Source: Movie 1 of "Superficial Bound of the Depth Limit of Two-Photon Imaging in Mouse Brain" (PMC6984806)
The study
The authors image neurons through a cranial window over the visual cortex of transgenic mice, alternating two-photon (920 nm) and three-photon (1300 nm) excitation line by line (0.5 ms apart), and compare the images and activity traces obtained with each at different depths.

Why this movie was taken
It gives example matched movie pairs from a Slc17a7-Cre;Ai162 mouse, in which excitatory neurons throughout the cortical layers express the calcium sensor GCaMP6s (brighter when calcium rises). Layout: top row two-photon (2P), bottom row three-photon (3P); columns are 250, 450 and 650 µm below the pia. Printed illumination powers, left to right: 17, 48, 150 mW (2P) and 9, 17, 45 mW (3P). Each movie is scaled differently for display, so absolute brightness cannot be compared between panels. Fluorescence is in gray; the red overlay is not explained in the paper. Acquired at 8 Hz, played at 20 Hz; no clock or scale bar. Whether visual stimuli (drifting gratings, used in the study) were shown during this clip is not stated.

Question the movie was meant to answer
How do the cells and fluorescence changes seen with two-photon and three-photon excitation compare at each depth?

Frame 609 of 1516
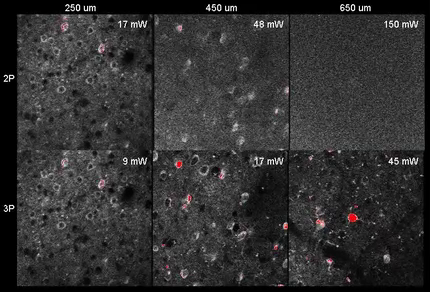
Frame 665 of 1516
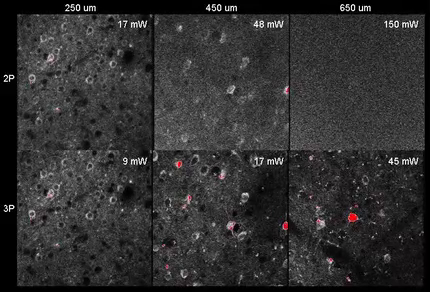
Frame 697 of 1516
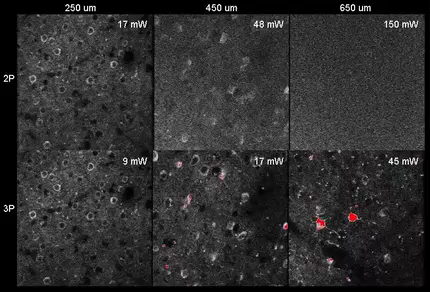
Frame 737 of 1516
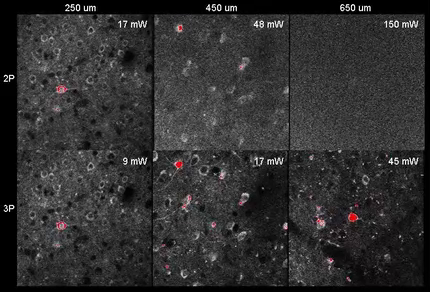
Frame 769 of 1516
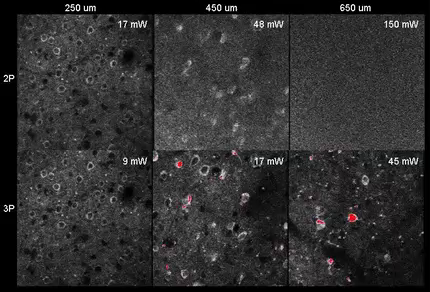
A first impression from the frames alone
One layer 2/3 neuron appears to fire repeatedly, with its strongest bursts when the tissue shifts, possibly a movement- or arousal-linked cell. The notes describe a bright ring near frame 605, a saturating ring near 735 and the strongest burst near 1509 without linking them. In the contact sheets all three lie at the same place relative to their neighbours, so they are probably one neuron. It is also modestly bright near 821, 1245 and 1469. The three strongest episodes fall near tissue displacement or changes in resting-ring sharpness, and neuropil looks brighter near 609 and 1509. The top neuron is also bright near both 609 and 1509. In other work, running and arousal raise activity in mouse visual cortex and also move the brain. My inference is a small group recruited during behavioural events. A focus shift is the main rival, but the soma reportedly stayed dim during an earlier shift of similar size, and both methods agree. Agreement between methods does not exclude motion, because they share the same tissue.

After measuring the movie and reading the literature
One neuron's biggest flashes coincide with brain shifts
One neuron in the shallow layers of mouse visual cortex lit up 14 times, and its four biggest flashes overlapped moments when the tissue moved; the flashes look like real calcium signals, but one three-minute clip with no record of behaviour cannot show that movement drives the cell.

What cannot be tested comes first. No running, pupil or stimulus record accompanies this clip, and a text search of the paper for awake, running or behaviour found nothing. The link to movement therefore rests only on motion of the tissue, and most of the tests of it are weak.

The first reader was right that the scattered bright rings are one neuron. After registration of the 250 µm panels they all lie on one soma. It has 14 events, the largest 1.57 at frame 1510, 1.32 at 739, 0.60 at 601 and 0.58 at 1465, in display-limited units, matching in two- and three-photon traces. The tissue moves at the stated times, with shifts that agree closely between panels.

The brightening is not simply a change of focus. Ten of ten quiet rings changed by at most 0.11 while this soma gained 0.5 to 1.4. At the same value of a focus proxy the soma averaged 0.08 in frames 613-690 but 1.05 and 1.51 in the two big bursts. Focus may still have added to those two, as no stack or red label exists.

Does the cell follow movement? All 4 of 4 events above 0.5 overlap motion with their rise, more than any circular shift gave, but that cut was chosen after looking. Across all events it is 8 of 14 (p = 0.096). Onsets alone give 2 of 4 and 5 of 14 (p = 0.26 and 0.29). The result depends on thresholds. The rise-to-speed correlation of 0.21 (p = 0.048) drops to 0.12 (p = 0.067) without the two largest bursts, and three other cells couple about as well. The soma exceeds 0.3 for only 18% of the longest motion epoch, and large events in ten other cells show no clear excess in motion, 10 of 21. Neuropil brightens with motion, which arousal or focus could explain. The top neuron joins near 609 and 1509, but also fires at 94 without motion and hardly at 739.

All four figures were opened; none plots this cell or any link to motion. The nearest opened paper finds 47% of excitatory V1 neurons locomotion-responsive during visual stimulation, and fidgets also recruit subsets. Nothing general is left as new.

So the observation stands and the activity is very likely real. A movement or arousal link for this one cell is about 35% likely; chance overlap in a 190-second clip is at least as good an account, and grating drive is not excluded. Running speed, pupil size and stimulus times for the session would decide it.

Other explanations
1. Chance coincidence: motion covers 21% of a 190 s clip in 9 epochs, 5 of them strong, and the cell fires sparsely. For: all-event p = 0.096, onset-only p = 0.26, threshold post hoc, 25 cells looked at. Against: 4 of 4 large events. About 45%.
2. Focus or lateral shift brightening S. For: PC1 and decorrelation change with the bursts at 739 and 1510, and the soma looks filled then. Against: 10 of 10 quiet rings change by at most 0.11; S is near baseline at equal PC1 in 613-690; bright at 715 and 1465 with little PC1 change. PC1 is only a proxy: there is no image stack or calcium-independent label. As the whole cause under 5%; adding to the two largest bursts about 30%.
3. Visual drive by gratings, which the study used. No 0.33 Hz peak in neuropil or S, but randomly ordered gratings need not give one. Not excluded, about 20%, and compatible with 1.
4. Different cells merged: excluded by registration.
5. Display clipping, red overlay and temporal smoothing: limit amplitude and timing, cannot create single-cell events. Under 2%.

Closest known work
Nearest: PMC5030095 (opened). Two-photon imaging of mouse V1 layers 2/3 and 4; 47% of excitatory neurons are locomotion-responsive during visual stimulation and 28% in darkness. Same: a subset of superficial excitatory cells. Differs: running measured, many mice. What is left as new here: nothing general, only this individual cell and its 4 of 4 overlap.
PMC9512619 (opened): fidgets evoke neutral, phasic, active or depressed responses across visual areas and layers. Same: brief events recruit a subset. Differs: behaviour filmed; responses stable across trials, unlike S.
PMC7318612 (opened): z motion during locomotion alters apparent activity of boutons, and somata of about 10 µm change relatively little. Same confound; differs in imaging synapses.
PMC6329792 (abstract only): three-photon GCaMP6s imaging across V1 layers in awake mice; visual responses.

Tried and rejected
(1) S as a pure focus artefact: rejected. (2) S leading tissue motion: a broad cross-correlation peak of 0.24 with S about 12 file frames early was not consistent event by event (motion first near 583 and 1456, calcium first near 709 and 1492). (3) A 3 s stimulus rhythm: not found. (4) Shared motion across depth columns: none. (5) A general movement signal in the field: 10 of 21 large events in other cells overlap motion, p = 0.26. (6) The first event test missed the burst at 1510 at the end of the clip and gave p = 0.057 and 0.077 for large events and 0.105 and 0.231 for all (decorrelation, speed); redone in checks.

